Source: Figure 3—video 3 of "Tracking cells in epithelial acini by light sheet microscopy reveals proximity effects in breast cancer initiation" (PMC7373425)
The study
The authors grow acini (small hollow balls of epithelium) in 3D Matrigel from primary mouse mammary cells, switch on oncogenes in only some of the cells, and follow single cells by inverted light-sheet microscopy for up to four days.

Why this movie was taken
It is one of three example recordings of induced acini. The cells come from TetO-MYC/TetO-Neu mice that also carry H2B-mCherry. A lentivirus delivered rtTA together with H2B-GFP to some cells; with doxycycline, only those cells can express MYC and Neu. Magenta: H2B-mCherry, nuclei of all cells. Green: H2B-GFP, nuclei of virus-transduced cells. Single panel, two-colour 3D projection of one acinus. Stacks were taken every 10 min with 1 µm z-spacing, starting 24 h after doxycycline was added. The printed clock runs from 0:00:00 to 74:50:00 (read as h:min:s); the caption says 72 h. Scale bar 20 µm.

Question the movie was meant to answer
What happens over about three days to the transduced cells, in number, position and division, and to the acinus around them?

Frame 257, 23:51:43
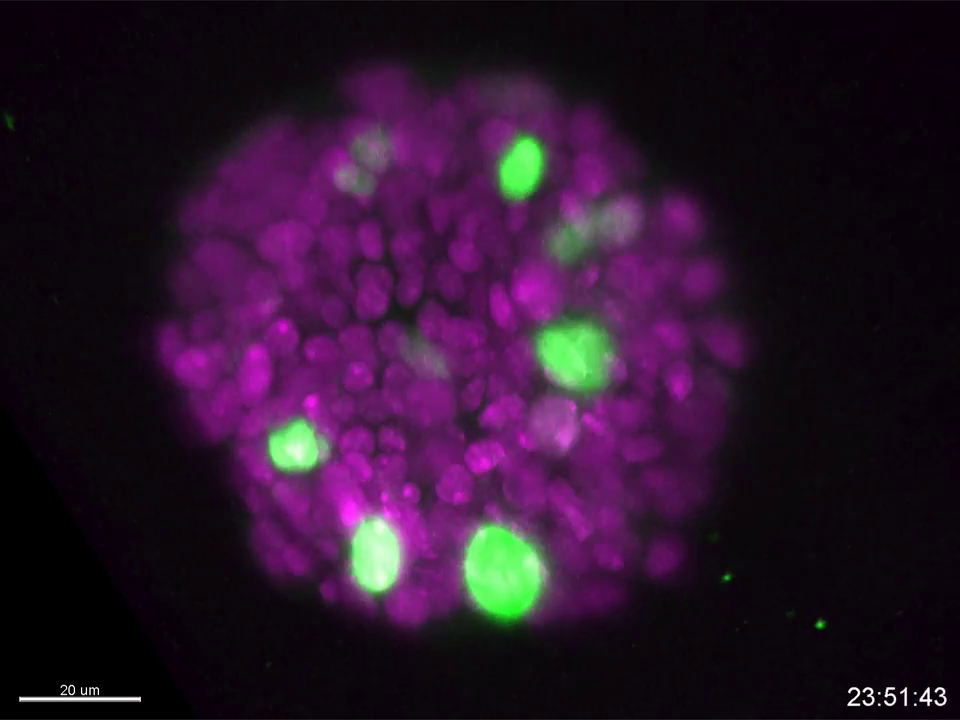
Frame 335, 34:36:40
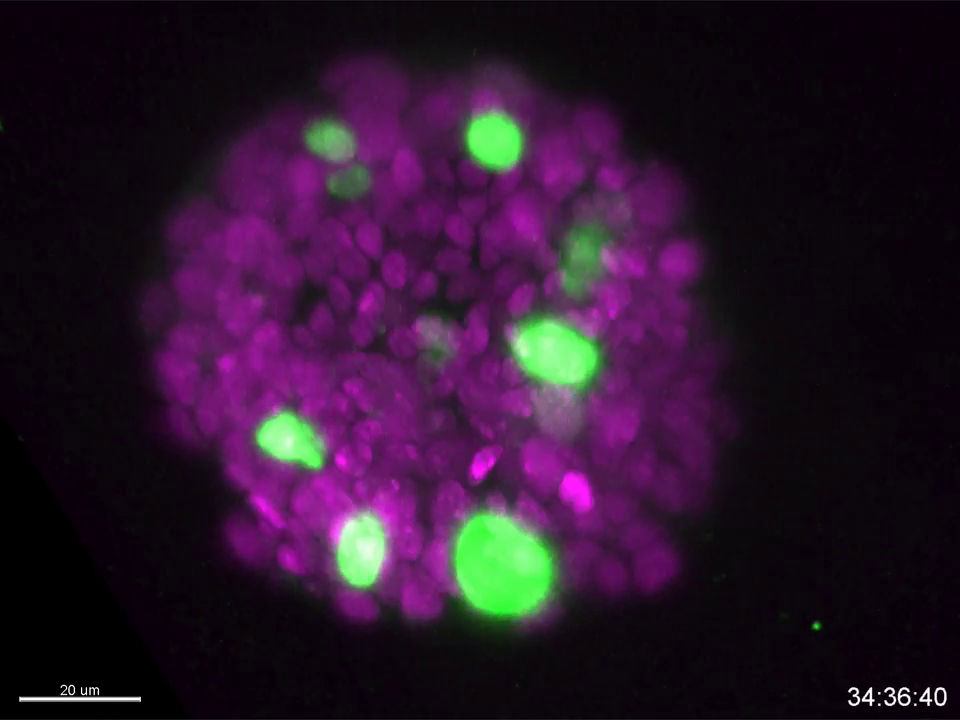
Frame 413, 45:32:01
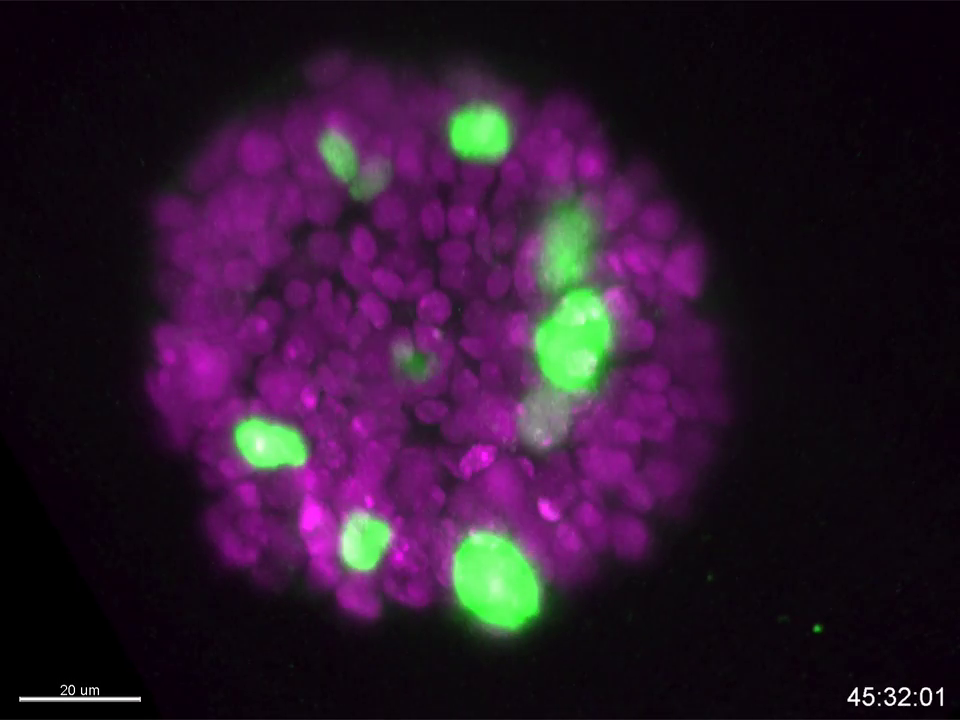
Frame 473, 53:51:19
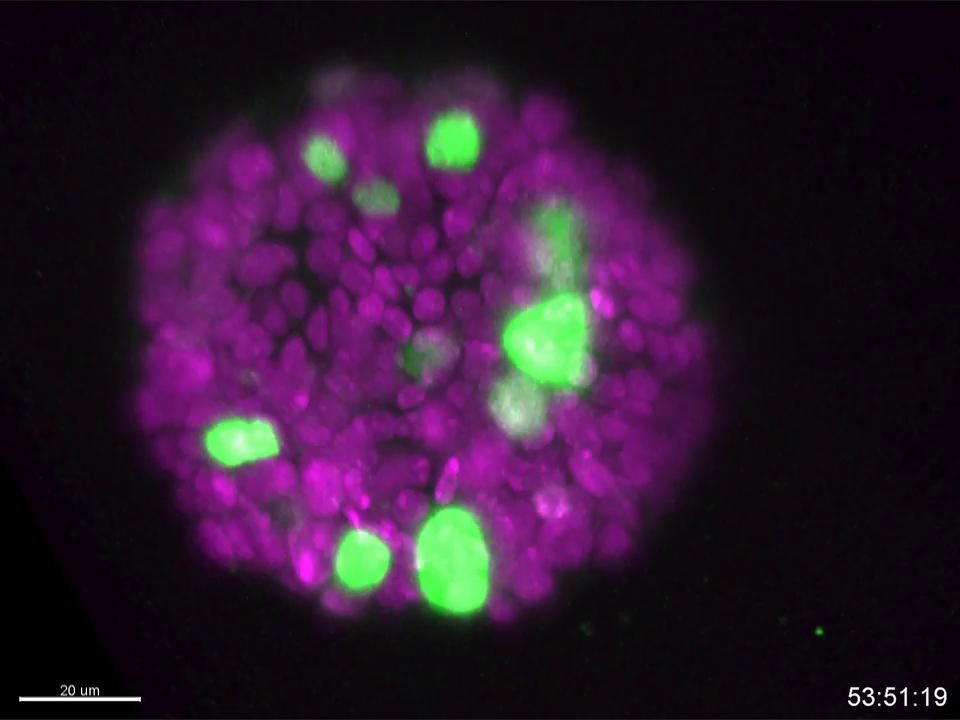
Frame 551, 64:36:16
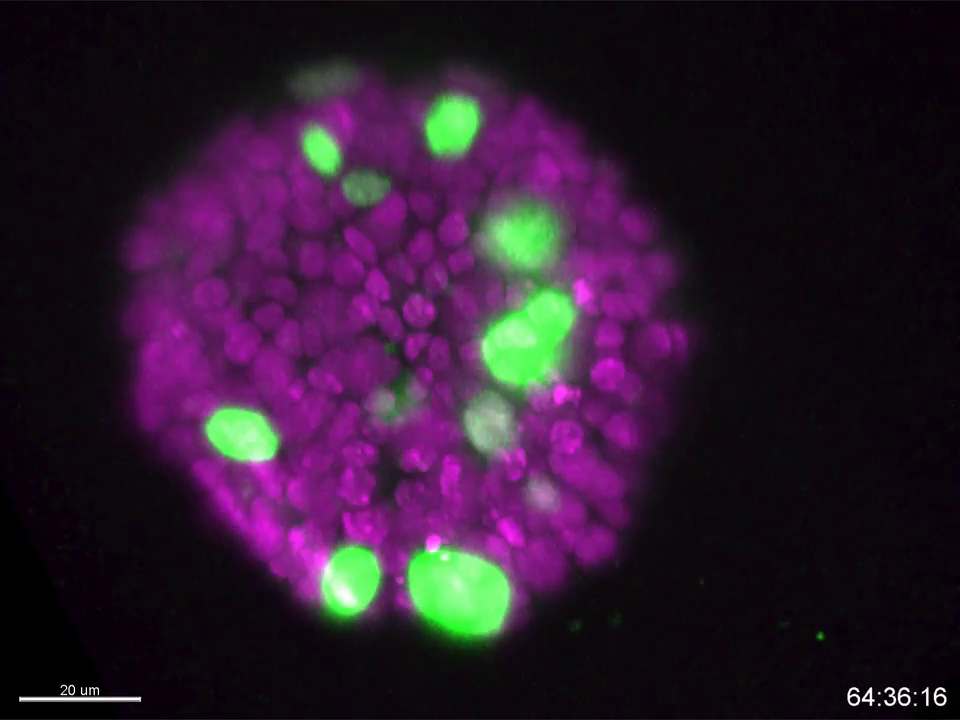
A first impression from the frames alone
The large nucleus repeatedly resolves into two bodies and re-merges. Seen: two-part outlines at about 25:25, 47:36, 57:40, 62:21-64:57 and 67:22, each followed by a single outline, with no condensed chromatin. The notes treat most of these separately; their recurrence over about 42 h is the observation. Inference: one persistent pair of nuclei that alternately align and separate in projection, either a binucleate cell (failed cytokinesis or fusion) or two transduced cells that stay together. A deeply folded single nucleus could also do this. The apparent large size could then be the sum of two nuclei, and a hidden division could have been missed.

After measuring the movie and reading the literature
A two-lobed labelled nucleus, flattened by projection
In one object of one acinus, a labelled nucleus looks two-lobed on and off after about 44 hours; its "re-merging" is probably two lobes hidden by an over-bright, flattened picture, and the movie cannot say whether it is one folded nucleus or two touching ones.

The tests that would settle this cannot be run: z-planes, 3D segmentation and a membrane label are absent. What follows concerns one object in one acinus.

By eye, 4 of the 5 listed episodes are real two-part outlines, all after about 43:50. The fifth, near 25:25, looks like a small dim nucleus partly crossed by a pale one, but my colour test did not support that overlap. The claim of one behaviour over 42 hours is therefore narrowed to the last 31 hours.

Outline measurement is mixed. Low solidity occurs in 18 of 95 frames after 400, in none of 52 from 297 to 399, but in 19 of 50 before that. The bright bottom nucleus dips in 1 of 195 frames, yet the bean-shaped left nucleus dips in 51 of 197. So a concave outline does not by itself mean two nuclei. What distinguishes the late episodes is a steady axis, +1 to -39 degrees in 16 frames, and the shape seen by eye.

The re-merging is best read as display. Green is saturated across the object, so a cleft facing the viewer disappears and only a waist in the outline shows. Small reorientations could make that waist come and go. In one frame, 569, one lobe dims alone and then returns. This is inference.

The paper's stills, seen from another side, fit a real change. The object I match is compact at 24, 36, 48 and 60 h of doxycycline, elongated at 72 h, and cleft at 84 and 96 h. The movie start also shows one compact nucleus from behind. This argues against a pair present from the beginning. The match is by position and tone and could be wrong. Figure 4c shows overlapping labelled bodies near this site at 74:50, but neighbours blur the assignment.

Its nature is open. A folded nucleus is slightly favoured because the lobes look unequal and joined at 96 h. Touching daughters or a binucleate cell remain possible: no mitotic figure is visible near 401, though it could be hidden. Projected area rose before 401 as well, so no clean doubling marks the event.

The other two movies were only sampled. The source paper pictures the object without comment and warns of false merges. The nearest paper opened describes binucleate mammary cells in lactation. A single saturated object with no nuclear count adds little; cause and any oncogene link are untested.

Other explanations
1. Two nuclei throughout, including 25:25 (reader's reading). For: low-solidity outlines in 19 of 50 early frames. Against: one compact nucleus from behind at the start; one body in Figure 3b at 48 and 60 h dox; 0 of 52 dips in 297-399. About 10-15% as an account of the whole series.
2. Ordinary division near 43:50, daughters staying together. For: abrupt notch 399-401; compact-then-cleft order in Figure 3b. Against: no condensed figure at 393-405, though skipped frames and saturation could hide one; no area step clearly tied to it. About 30%.
3. A separate labelled nucleus moved in. For: labelled nuclei just above and below; Figure 4c shows three apposed bodies near here at 74:50. Against: the upper neighbour stays separately visible in lobed frames. About 10%.
4. Cell fusion: no positive evidence. Under 3%.

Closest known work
PMC4844753 is the nearest paper opened (passages; abstract): binucleate mouse mammary secretory cells from failed cytokinesis around lactation, larger than mononucleate ones, with no double-labelled cells to suggest fusion. Same: mammary epithelium and possible two nuclei. Differs: lactating gland and proven binucleation; here acini from virgin mice, induced oncogenes, nuclei not counted.
PMC7373425 (source, opened): pictures the object in Figure 3b and names false merges; does not discuss lobing.
PMC6070485 (abstract only): Plk1 overexpression, cytokinesis defects, polyploid cells. PMC2440349 (abstract only): Pim-1 and polyploidy in mammary cells.
Left as new: only the timed course of one lobed object in one induced acinus.

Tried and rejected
First measuring script plotted one control and then failed; a second gave no output; the third worked, with the bottom-left control tracked in only 3 frames and the top one in 143. Solidity rejected as proof of two nuclei: left control 51 of 197 low, and early frames of the object dip more often than late ones. Red-channel test for an overlying nucleus: not supported (93 in the low-green part against 117 in the bright part at frame 269). Projected area rejected as a size measure because of saturation. Crops meant for Figure 4c time 0 missed the panel.

